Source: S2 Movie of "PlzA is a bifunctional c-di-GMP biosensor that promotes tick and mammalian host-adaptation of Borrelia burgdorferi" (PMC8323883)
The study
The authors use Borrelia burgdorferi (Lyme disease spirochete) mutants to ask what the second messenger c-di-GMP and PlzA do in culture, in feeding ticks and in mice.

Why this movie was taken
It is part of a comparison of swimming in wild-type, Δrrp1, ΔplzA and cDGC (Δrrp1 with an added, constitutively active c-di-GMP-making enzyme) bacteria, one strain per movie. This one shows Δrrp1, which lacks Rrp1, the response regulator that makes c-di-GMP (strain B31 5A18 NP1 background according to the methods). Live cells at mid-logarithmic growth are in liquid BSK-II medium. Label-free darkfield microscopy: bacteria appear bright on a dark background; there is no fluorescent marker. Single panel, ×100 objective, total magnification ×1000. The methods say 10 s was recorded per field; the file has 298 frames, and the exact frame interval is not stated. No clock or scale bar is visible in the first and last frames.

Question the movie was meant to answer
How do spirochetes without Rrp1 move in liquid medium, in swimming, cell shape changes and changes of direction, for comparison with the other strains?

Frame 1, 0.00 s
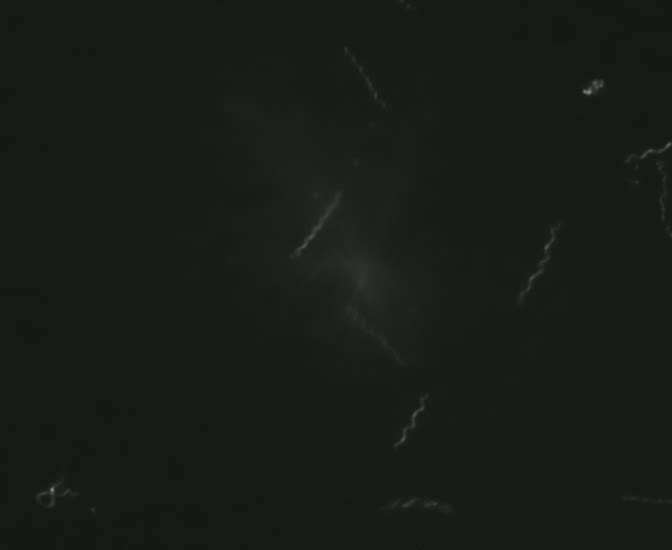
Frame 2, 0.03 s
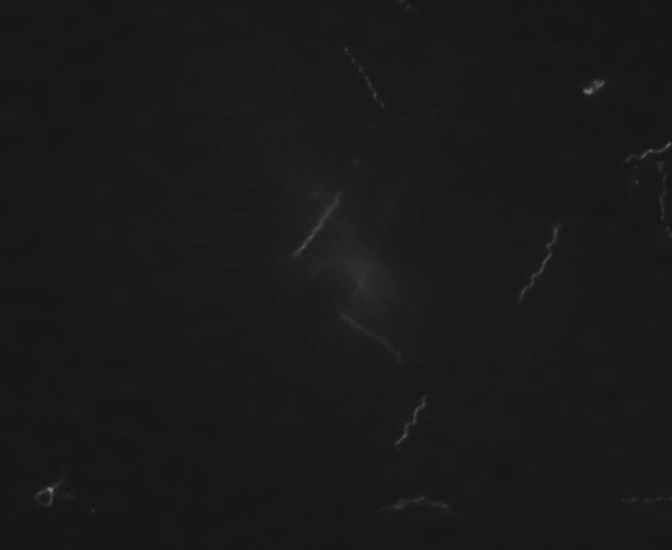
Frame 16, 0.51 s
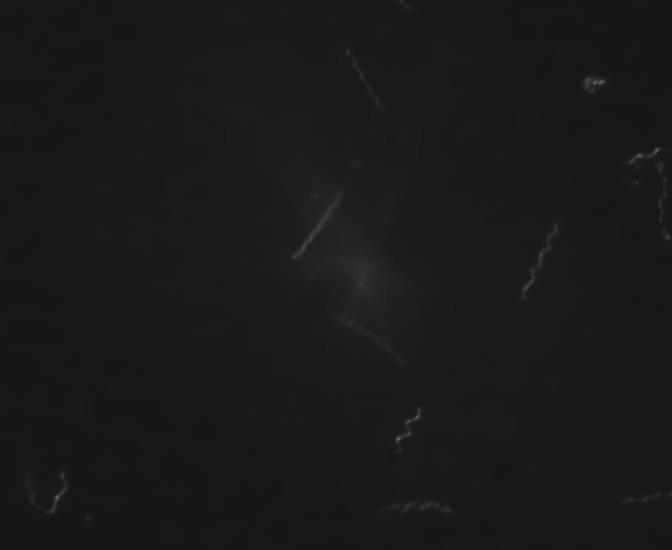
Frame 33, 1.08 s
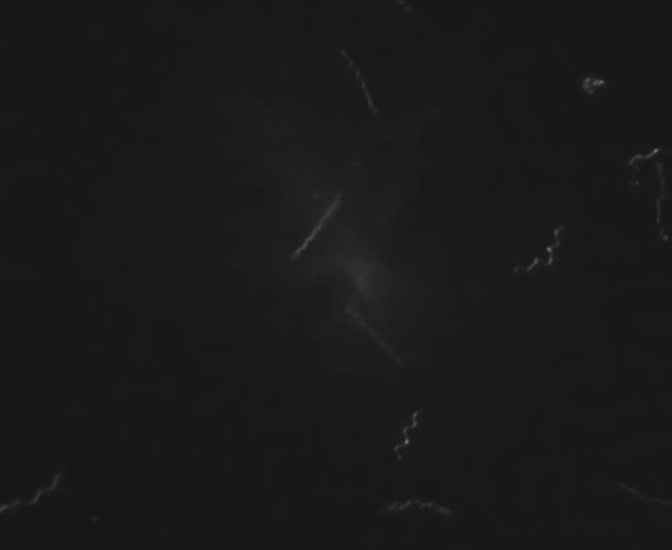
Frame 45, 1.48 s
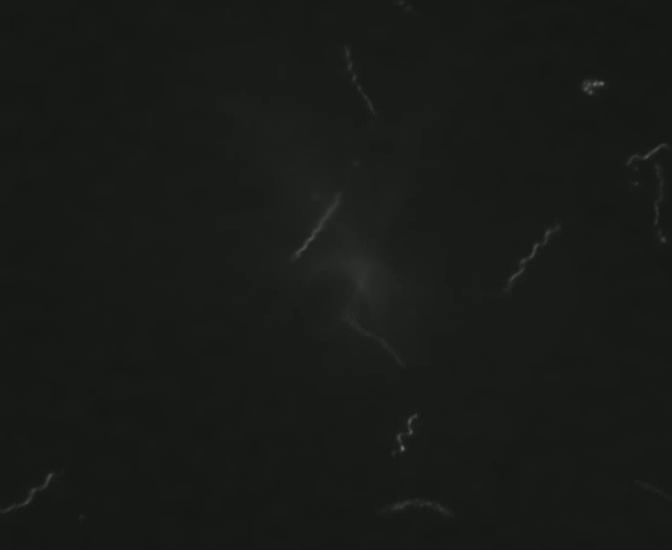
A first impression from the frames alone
Cells sort into drifting and anchored groups, and part-anchored cells swing like weathervanes toward one side. Seen: the top cell, the vertical right-margin cell, the short wavy cell and the free speck all shift toward the left side of the field by roughly half a cell length or more over 10 s. The cell beside the haze, the faint cell and the compact object stay nearly in place. The long cell keeps its right end while its free end swings through nearly a quarter turn until it points the way the free objects drift. The net sense of swing is the same before and after its wave reverses near 3.0-3.5 s, with the largest steps at its flexes near 0.8-1.4 s and 8.1-8.6 s. Established: a rod held at one end turns downstream in a flow. Inference: flow acting on a polar tether explains this pivot better than flagellar thrust, which should change sign with the wave, and flexes may let the cell swing faster. Consequence: only the few unanchored cells can be used to judge whether Δrrp1 cells run. The top cell also turns although it is not obviously tethered, so shear or its own motion must add something.

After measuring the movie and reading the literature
Drift is real; one held cell swings downstream
In this film of Lyme bacteria the liquid creeps slowly to the left past stuck cells, and one bacterium held by an end (one cell only) ends up pointing roughly that way, but it turned further than a simple model of that creep allows, so its own movements probably helped, which remains untested.

The first reader proposed that slow flow carries loose Lyme spirochetes left and turns part-anchored ones like weathervanes. What would settle this, a flow-free or reversed-flow film, does not exist, and only one cell pivots clearly.

The drift is real. Three of 3 glass spots stay put sideways, while the top cell, the vertical cell's tip and a speck move left at 5.5, 6.7 and 4.4 px/s. The top cell goes mostly broadside, which axial swimming cannot do. The haze cell, faint cell and compact object stay. S4 shows far stronger carriage past fixed cells; S3 has one weakly drifting speck; S1 shows none.

The grouping is partly wrong. The short wavy cell hardly moves left for 4 s, then swims along its axis at up to 25 px/s; motion matches wave direction in 9 of 10 seconds. The vertical cell drifts bodily. Of 4 cells that look end-held, 1 swings clearly; the haze cell turns 4 deg the other way, and the two corner cells, cut by the frame, show no clear net swing.

That one long cell keeps its right end within about 5 px and turns 85 deg, ending near the top cell's drift direction. Its quiet turning, 6.5-6.8 deg/s, is of the order expected from the drift, but a simple end-held rod in that drift would turn only 24-55 deg in 10 s. It also swings back 9 deg after a wave reversal.

Two tests went against my own sharper reading. With windows defined by length alone, turning in flexes is not significantly concentrated (p = 0.074; 2 of 3 dips downstream, 1 back). Turning sense does not follow wave direction (6 of 8 versus 5 of 9 windows downstream), which agrees with the first reader. So I hold only that, in this cell, drift probably biases the direction and the cell's own movement probably adds to it (0.6); flow alone (0.18) or motor action alone (0.22) remain possible.

The caution that follows is useful: attached cells and drift must be separated before judging runs. The paper cites this movie for Δrrp1 cells being locked in run mode; the passages found mention no drift or attachment, and Figs 3 and 8 plot no motility. Waves reverse in the long and short cells here, but two cells do not contradict a population statement.

Flow-aligned, end-held Borrelia are known in vessels, and passive end-held rods align with flow. Little beyond one cell's time course is new.

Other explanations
1) Flow alone (the first reader's inference). For: downstream net sense, no dependence on wave direction (6 of 8 versus 5 of 9 windows), quiet-phase rate of the right order, and flex concentration is not significant with unbiased windows. Against: swing above the model range, back-swing of +9 deg at 3.5-4.2 s, only 1 of 4 end-held candidates swings. 0.18.

2) The cell's own thrust and flexing alone, downstream by chance. For: n = 1; 2 of 3 length dips carry large turns; in S3, where drift is weak, one cell turns about 30 deg net. Against: quiet-phase turning in one sense at about the drift-predicted rate; wave reversal does not set the sense. 0.22.

3) Rolling of the rotating body on the glass. For: could move a cell broadside and turn a held one past the flow axis. Against: turning sense should follow wave direction, and does not; the speck also drifts. About 0.05 for the drift.

4) Stage or registration drift. Rejected in x (3 of 3 static spots), present in y (+3.8 px).

5) Flexing speeds passive turning by shortening the cell. Length falls at most about 1.5-fold while the fastest turn is about 8 times the quiet rate; 1 of 3 dips turns the wrong way. Not enough alone (inference).

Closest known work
Nearest: PMC2408724 (opened): B. burgdorferi in mouse vessels; stationary cells lie lengthwise along blood flow, looser parts move more than the deepest-held part, transient contact can be at a tip. Same: held spirochetes orient with flow. Left as new: only the stepwise time course of one end-held cell on a slide in weak drift.

PMC5746567 (opened): a passive end-held rod aligns more with flow as flow rises; the physics.
PMC2237901 (opened): B. burgdorferi tethered to a platelet slides back and forth with reversals; no flow pivot.
PMC2542414 (opened): tethering and dragging in vessels; no pivot analysis.
PMC4013479 (opened): review; rrp1 mutant reported not to reverse; wild type run-flex/pause-reverse.
PMC3128128 (opened): its rrp1 mutant had no apparent motility defect.
PMC7434897 (abstract only): Leptospira with one end in gel switches more often.

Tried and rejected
My own first claim that the turn is concentrated in flexes: p = 0.013 with hand-picked windows, but 0.074 when windows come from length alone, so it is withdrawn as a finding. My suggestion that wave reversal drives back-swing: one event, not borne out across windows. Stage drift in x rejected. Automatic largest-blob tracks of the vertical, bottom and late long cell broke up and were replaced. Top cell's wave not resolved. S3 angles are partly spoiled by merging. Length dips do not capture the 9.4-10 s turn (-17.7 deg).

